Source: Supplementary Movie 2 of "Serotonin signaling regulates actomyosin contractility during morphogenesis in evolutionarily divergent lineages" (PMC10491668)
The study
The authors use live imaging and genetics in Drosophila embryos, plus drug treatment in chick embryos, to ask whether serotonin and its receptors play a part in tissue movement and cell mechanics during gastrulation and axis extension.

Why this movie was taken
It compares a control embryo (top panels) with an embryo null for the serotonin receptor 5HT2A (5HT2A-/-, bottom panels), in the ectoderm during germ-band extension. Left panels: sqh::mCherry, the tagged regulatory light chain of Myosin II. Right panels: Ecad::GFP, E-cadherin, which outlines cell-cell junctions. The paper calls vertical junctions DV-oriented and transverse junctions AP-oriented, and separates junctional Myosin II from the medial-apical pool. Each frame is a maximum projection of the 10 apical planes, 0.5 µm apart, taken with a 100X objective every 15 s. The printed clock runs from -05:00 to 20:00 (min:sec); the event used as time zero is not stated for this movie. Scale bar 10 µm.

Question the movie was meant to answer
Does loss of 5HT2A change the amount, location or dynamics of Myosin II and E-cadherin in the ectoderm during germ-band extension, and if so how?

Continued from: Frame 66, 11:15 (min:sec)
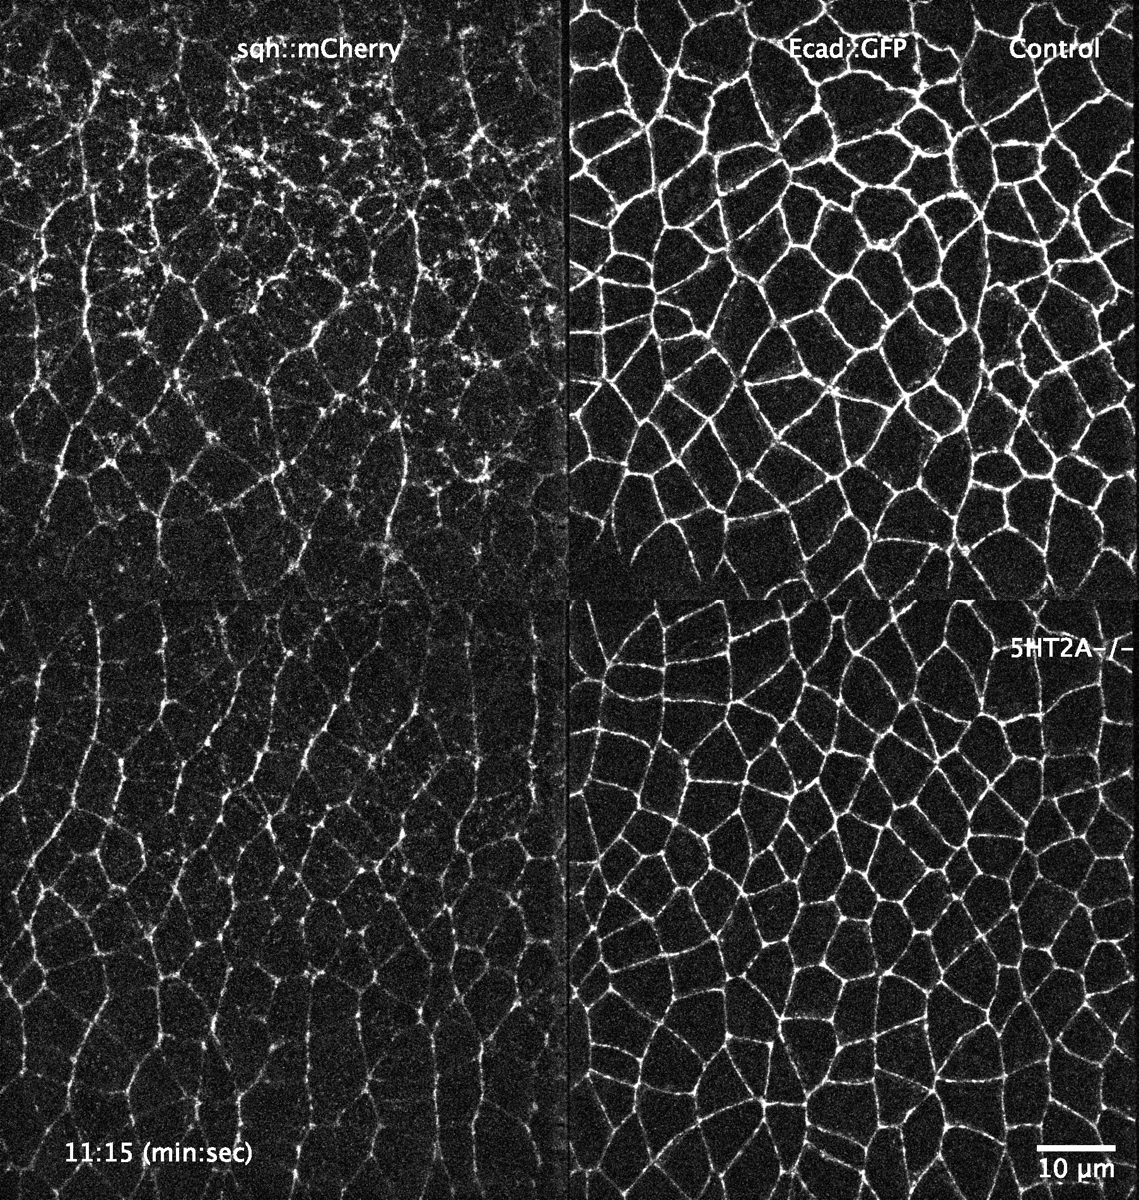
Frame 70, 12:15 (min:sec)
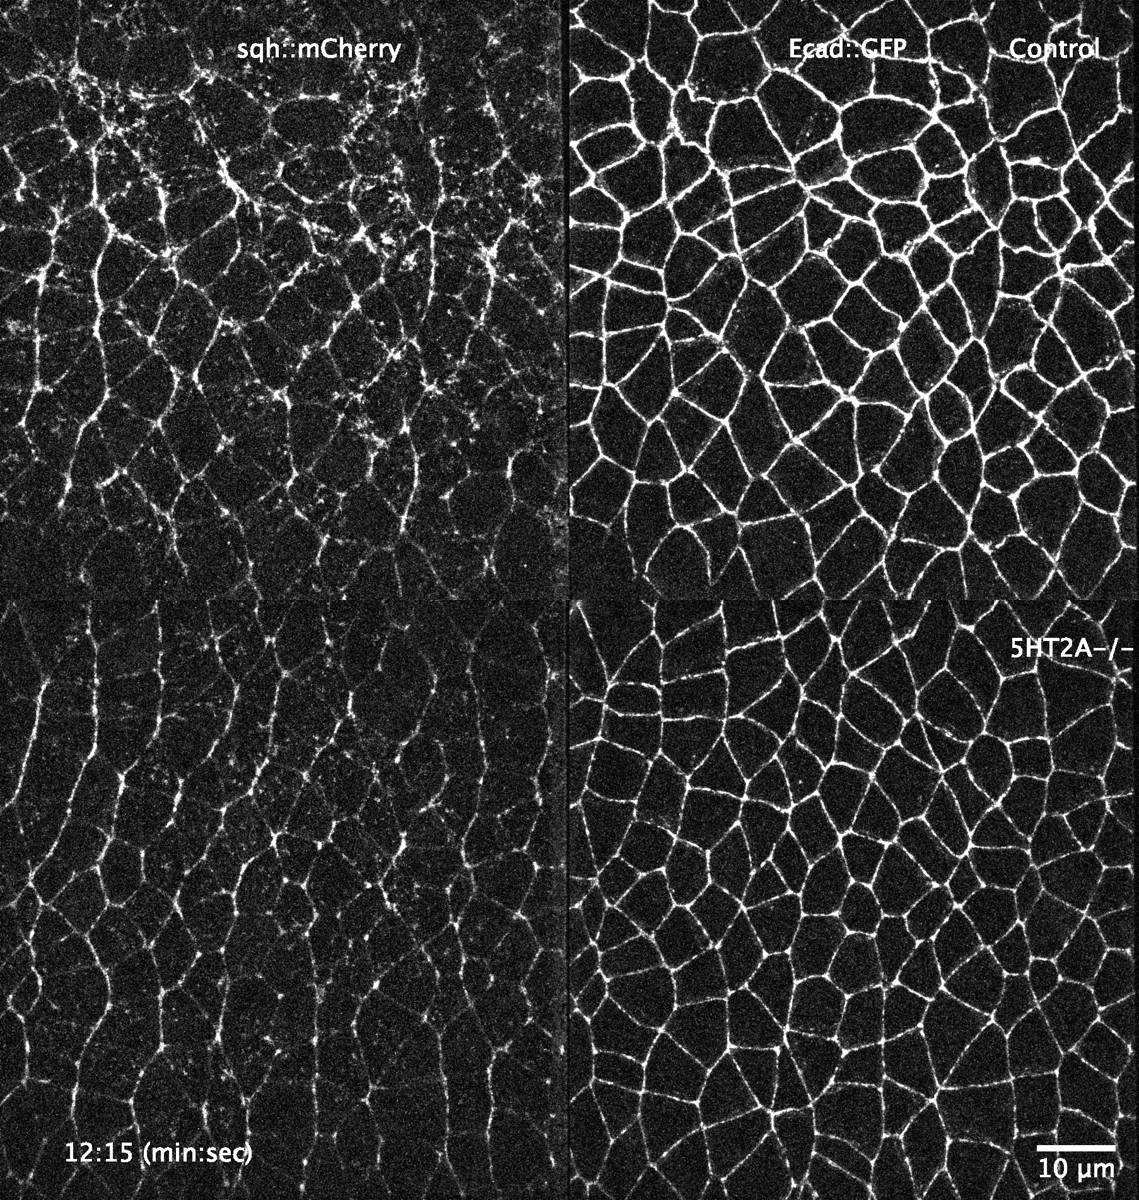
The control ectoderm concentrates its upper medial-apical contraction and then partly releases it. The streaks gather into a bright star by 11:30–11:45, next to a vertex where several junctions meet; by 12:15 Myosin II lies mainly along a short, oblique line there. This fits medial actomyosin flowing onto junctions, although separate junctional recruitment would look similar. Nearby, Myosin II clusters thin and a large upper-row cell regains a smoother, wider outline, as expected when pulling eases. Clusters and crumpled E-cadherin persist farther right. The flattened small apex becomes rounder, another reversible change.

Upper control rows move about 2 µm toward the lower rows, which barely shift along DV, so the tissue converges by about 4% in the minute. At left mid-field, AP neighbours part at about 11:00–11:15 and the cells above and below gain a contact by 11:30 that grows by 12:15, a completed exchange beside the earlier one.

Mutant Myosin II stays steady as thin DV lines, stronger at left, with few medial puncta and no comparable star. Its upper rows move about 2 µm along DV and its lower rows 1 µm, so convergence survives at a lower rate. A mutant group in mid-right completes an exchange at about 11:45.

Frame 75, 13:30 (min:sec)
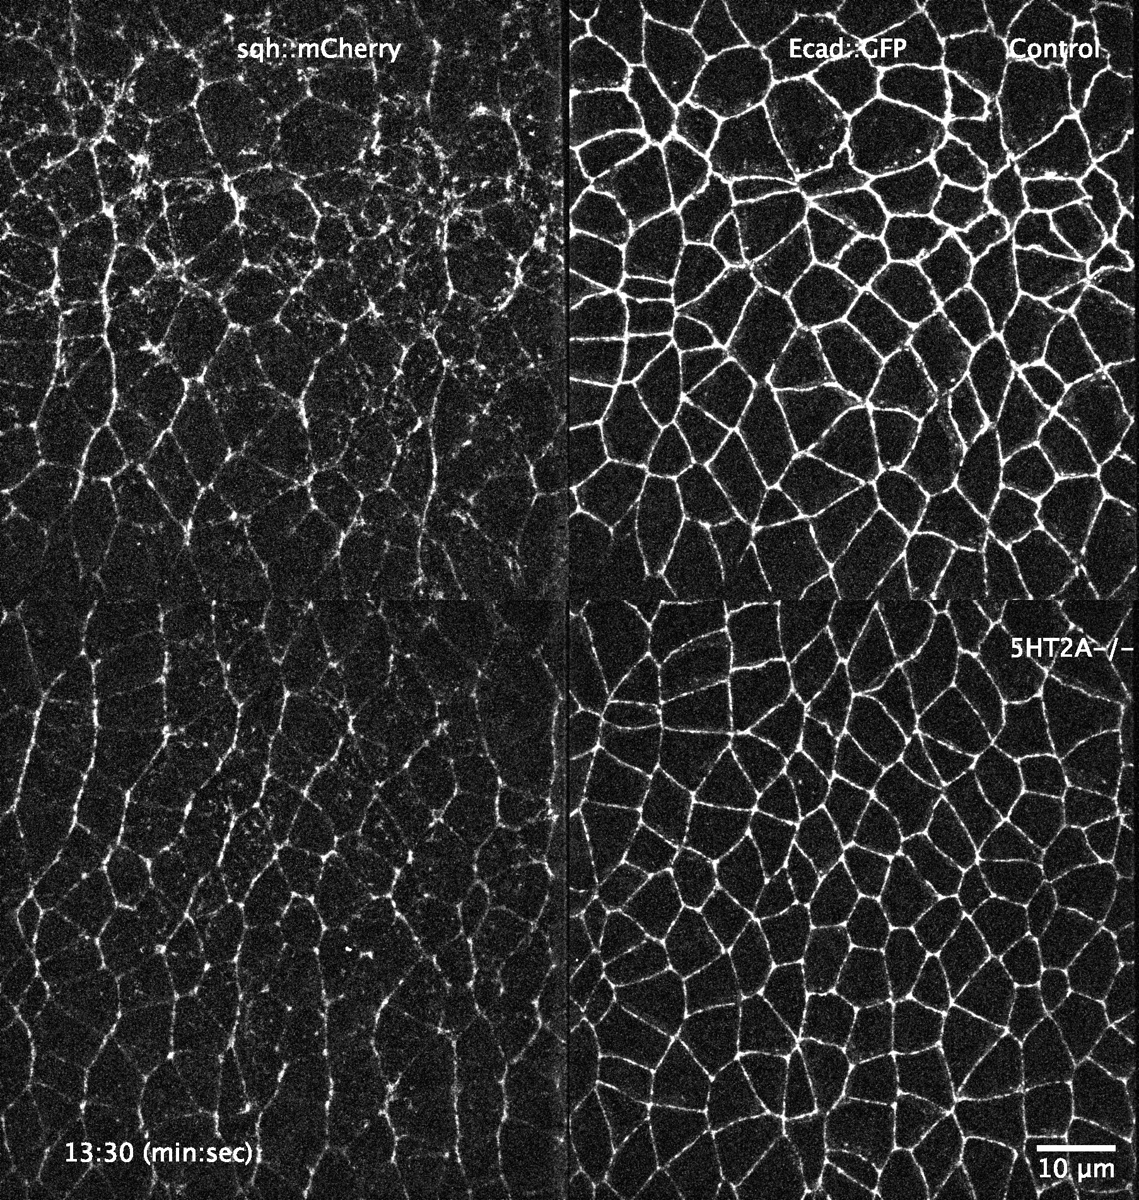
The control ectoderm releases medial-apical contraction in some cells while others keep pulling. Myosin II gathers in the upper right around 12:45, then spreads but persists there with crumpled E-cadherin outlines. Two large apices in the upper middle widen, to about 95 µm², as their interiors clear of Myosin II, as expected when pulling eases. In the lower mid-right, clusters thin while a smoother DV Myosin II line remains, so junctional tension can probably persist between medial pulses.

At upper left, small apices crowd around a bright, rosette-like convergence of junctions with Myosin II beside it. The Myosin II left by the earlier star stays on its short oblique line for over a minute, without a clear new AP-oriented junction there. At left mid-field, by contrast, the contacts gained between DV neighbours keep lengthening. The round mid-field apex narrows into a DV-elongated lens, and an adjoining contact becomes beaded and partly doubled, through buckling or junction tilt.

Mutant Myosin II keeps its thin DV lines with scattered medial puncta; a slight dimming at 12:45 affects E-cadherin too, so focus probably causes it. Low in the mutant sheet a group exchanges neighbours at about 13:15. The control extends along AP by about 2.5% per minute and the mutant by about 1%.

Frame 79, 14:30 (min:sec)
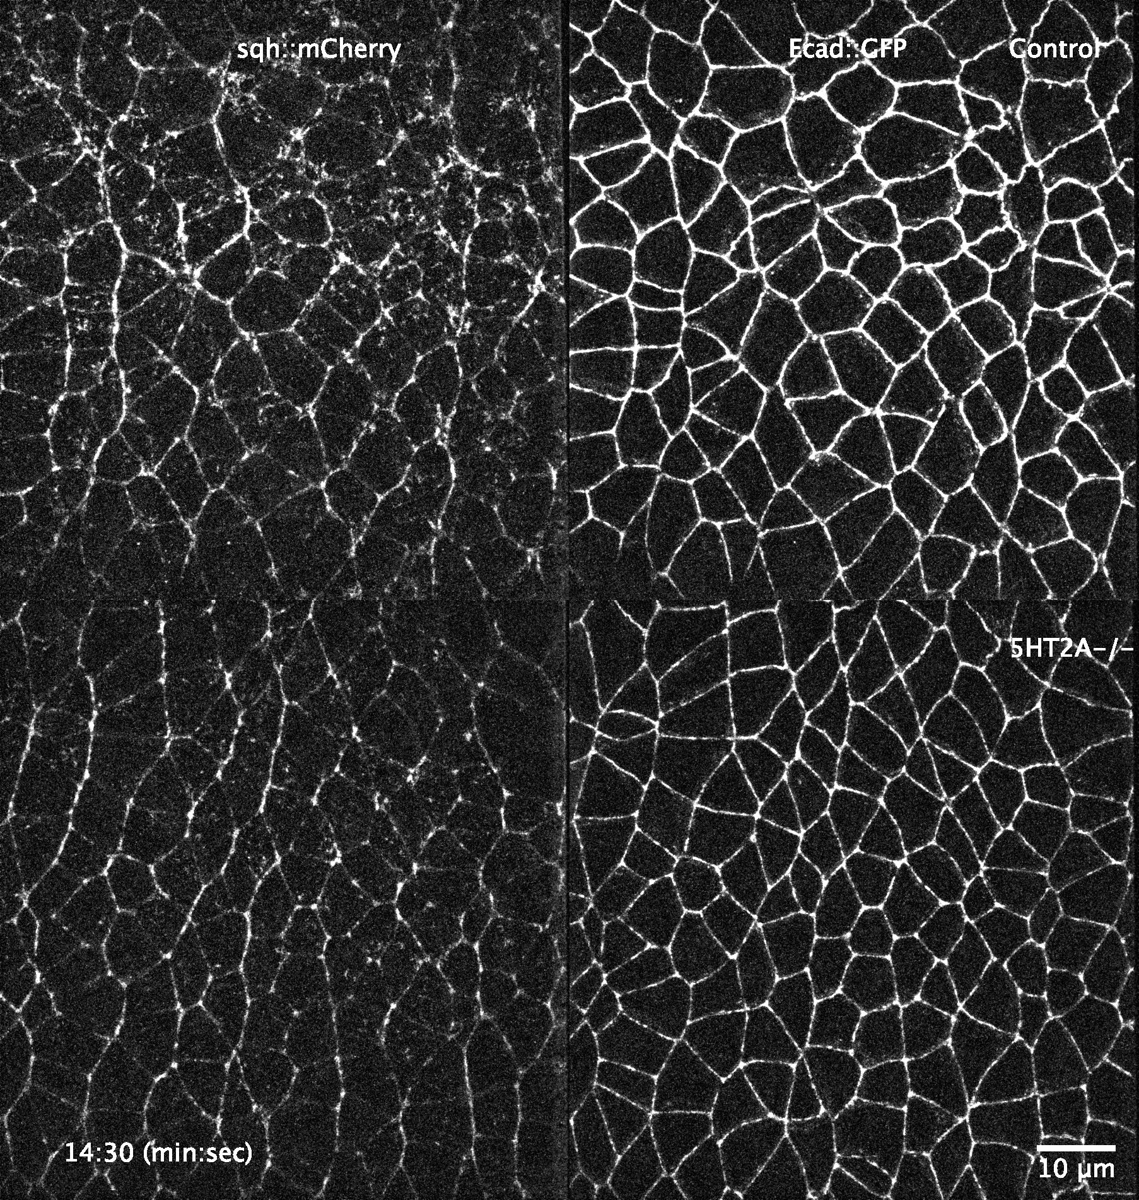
The control ectoderm is again switching cells between contraction and release. The compressed small apex in the mid-right narrows to a beaded slit, then opens from about 14:00 into a smooth four-sided cell by 14:30. Its doubled, beaded outline at 13:30 therefore probably reflected membrane crowding during compression, and was not an exchange. Farther right, several junctions gather into a compact star-shaped vertex by 13:45 that lasts through 14:30 with Myosin II around it, a good rosette candidate with no resolution yet.

Medial-apical clusters concentrate in the upper right around 14:00, where small apices keep crumpled E-cadherin outlines. By 14:30 Myosin II also stands out in streaks and on a vertex in the left mid-field. Control cells shift about 1.4 µm along AP at the left and 2.4 µm at the right, with matching convergence along DV, so the tissue still extends, by a little over 2% in the minute, at about half its earlier pace.

Mutant Myosin II holds steady along thin DV lines, with few medial puncta, and the mutant extends by about 1.6%. Its E-cadherin stays smooth and fine, without comparable crumpling, consistent with weaker apical pulling.

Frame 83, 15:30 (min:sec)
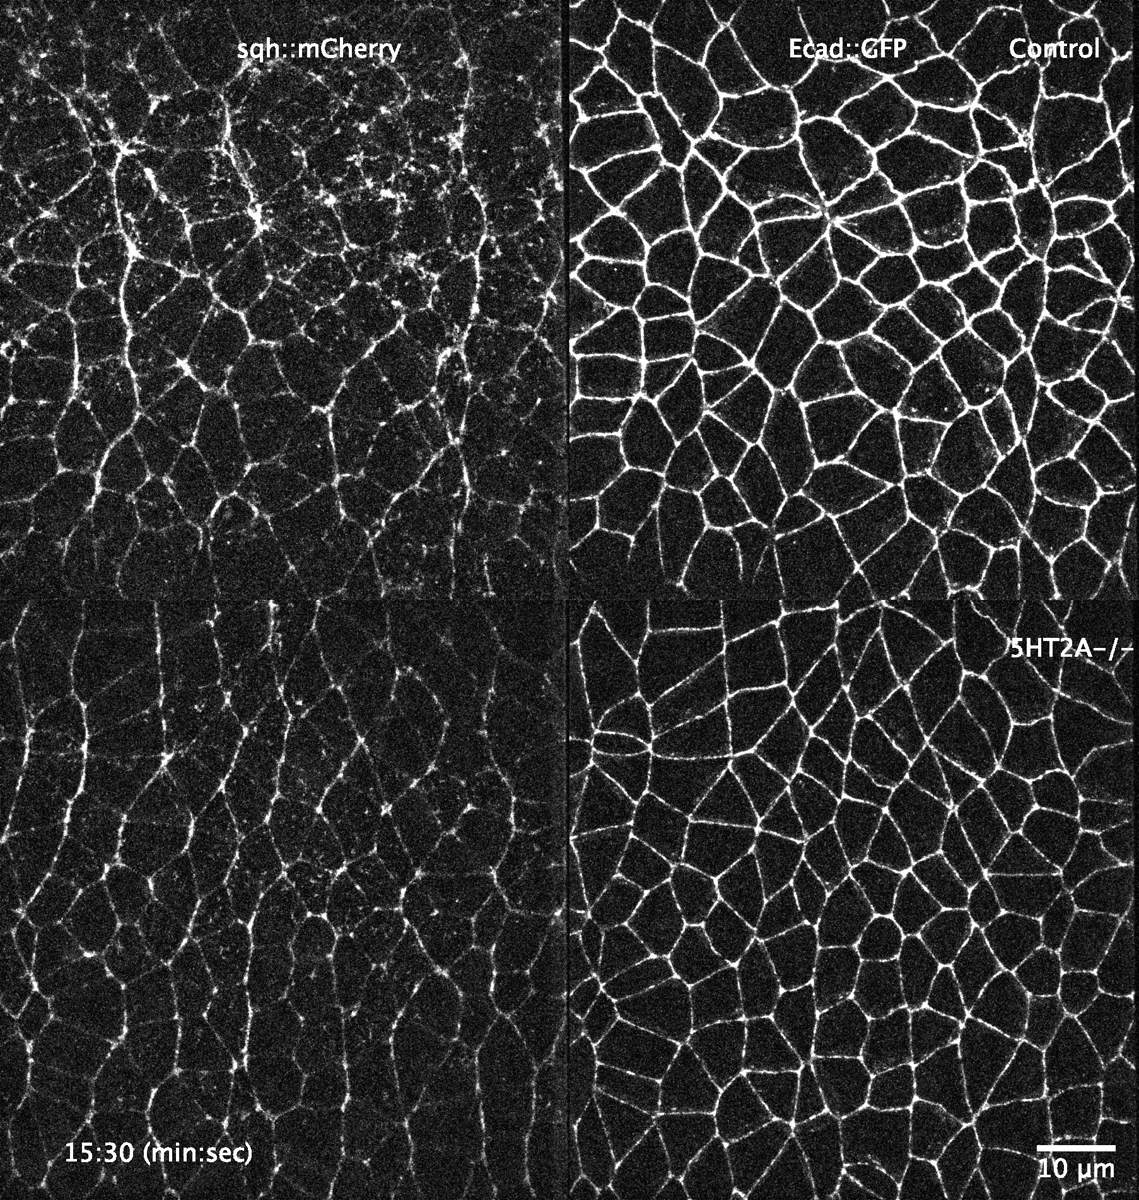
The control ectoderm focuses its upper medial-apical contraction onto a shared vertex. Myosin II clusters crowd the cells around an upper mid-field convergence of junctions at about 15:00, then condense at that point by 15:15–15:30, where a bright focus joins a DV line. E-cadherin gathers there too, and flanking apices narrow to wedges and slivers, so this is probably a tightening rosette. This order fits medial actomyosin flowing onto junctions, although local recruitment remains possible. The rosette opens no AP-oriented junction, but just to its left a pair of AP neighbours has parted and the cells between them meet by 15:30.

Farther right, clusters become finer and crumpled outlines partly smooth, as expected when pulling eases, while the long DV lines become more continuous. The four-sided cell that had opened by 14:30 narrows again to a beaded slit, one more reversible cycle. The earlier rosette candidate nears the field edge unresolved.

Mutant Myosin II stays level along thin DV lines and a few vertices, without comparable focusing. Its upper rows shift about 1.5 µm along DV and its lower rows half as much, and the sheet extends along AP at least as fast as control in this minute, so convergent extension continues at this Myosin II level.

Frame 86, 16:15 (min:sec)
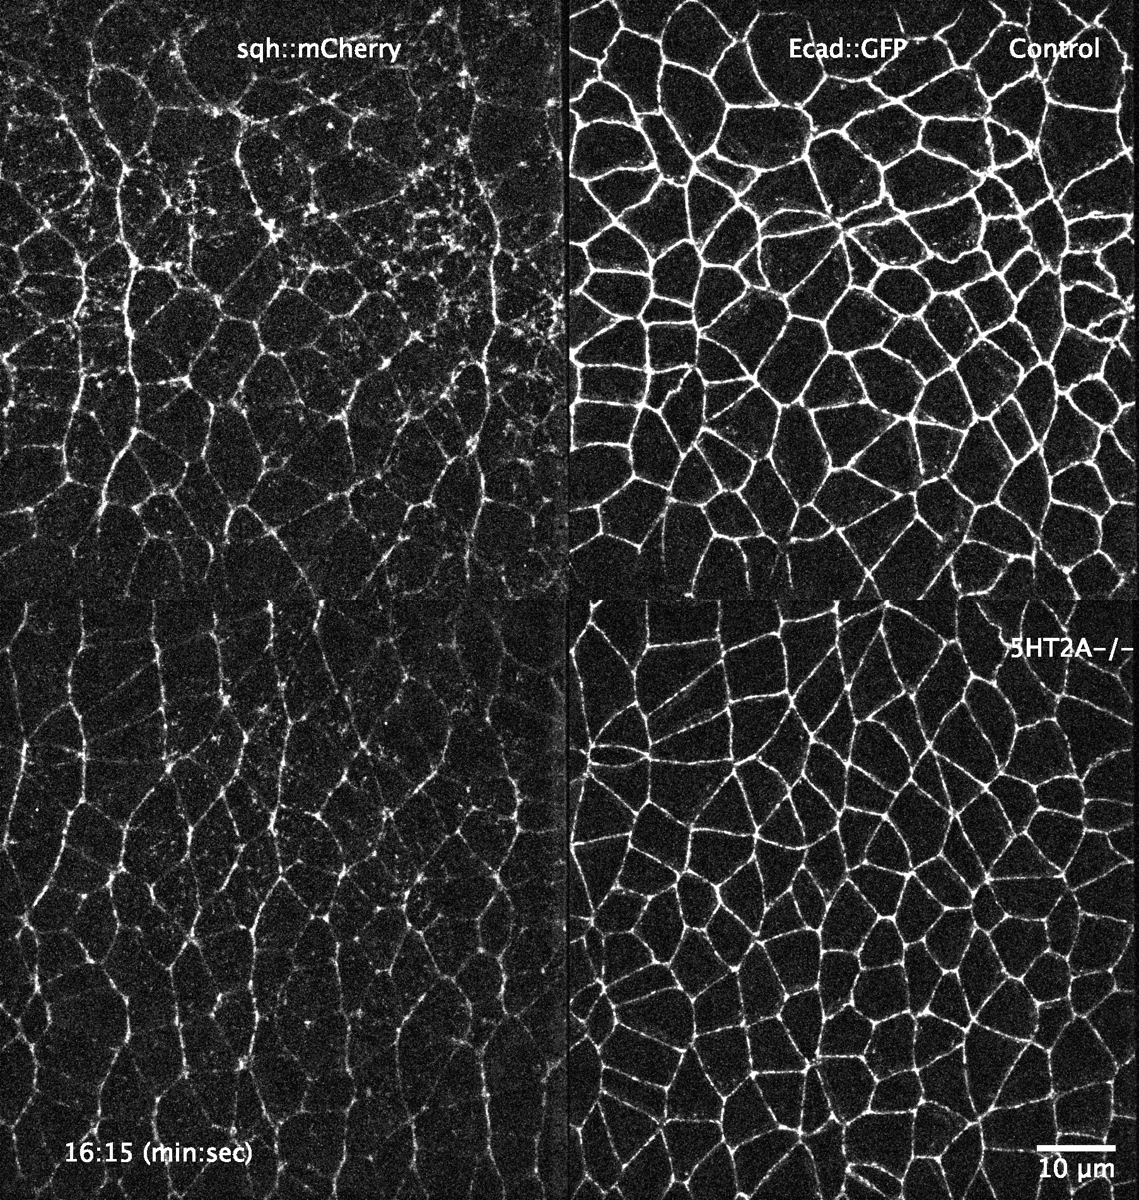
The control ectoderm releases contraction in its upper rows and renews it elsewhere, while the upper mid-field rosette holds. Several large upper cells clear much of their medial Myosin II and take on wide, smooth outlines, as expected of relaxing apices. Clusters gather instead along the upper left DV line and across the mid-right, where cells near the edge keep crumpled E-cadherin. The Myosin II focus at the rosette survives the thinning of clusters around it. Its narrow flanking apices remain wedged against the vertex, so the junctional load probably outlasts the medial burst; no AP-oriented junction opens.

The mid-right slit reopens into a four-sided cell by 16:15, another reversible cycle, while a left mid-field junction becomes kinked and beaded, probably under fresh local pulling. The right DV line shifts about 2 µm along AP and the left barely moves, again consistent with local extension.

Mutant Myosin II changes little, weakening slightly along its thin DV lines by 16:15, without a medial burst, and the mutant sheet moves by less than 1 µm. A lens-shaped cell at left narrows along DV, so mutant apices still change shape.

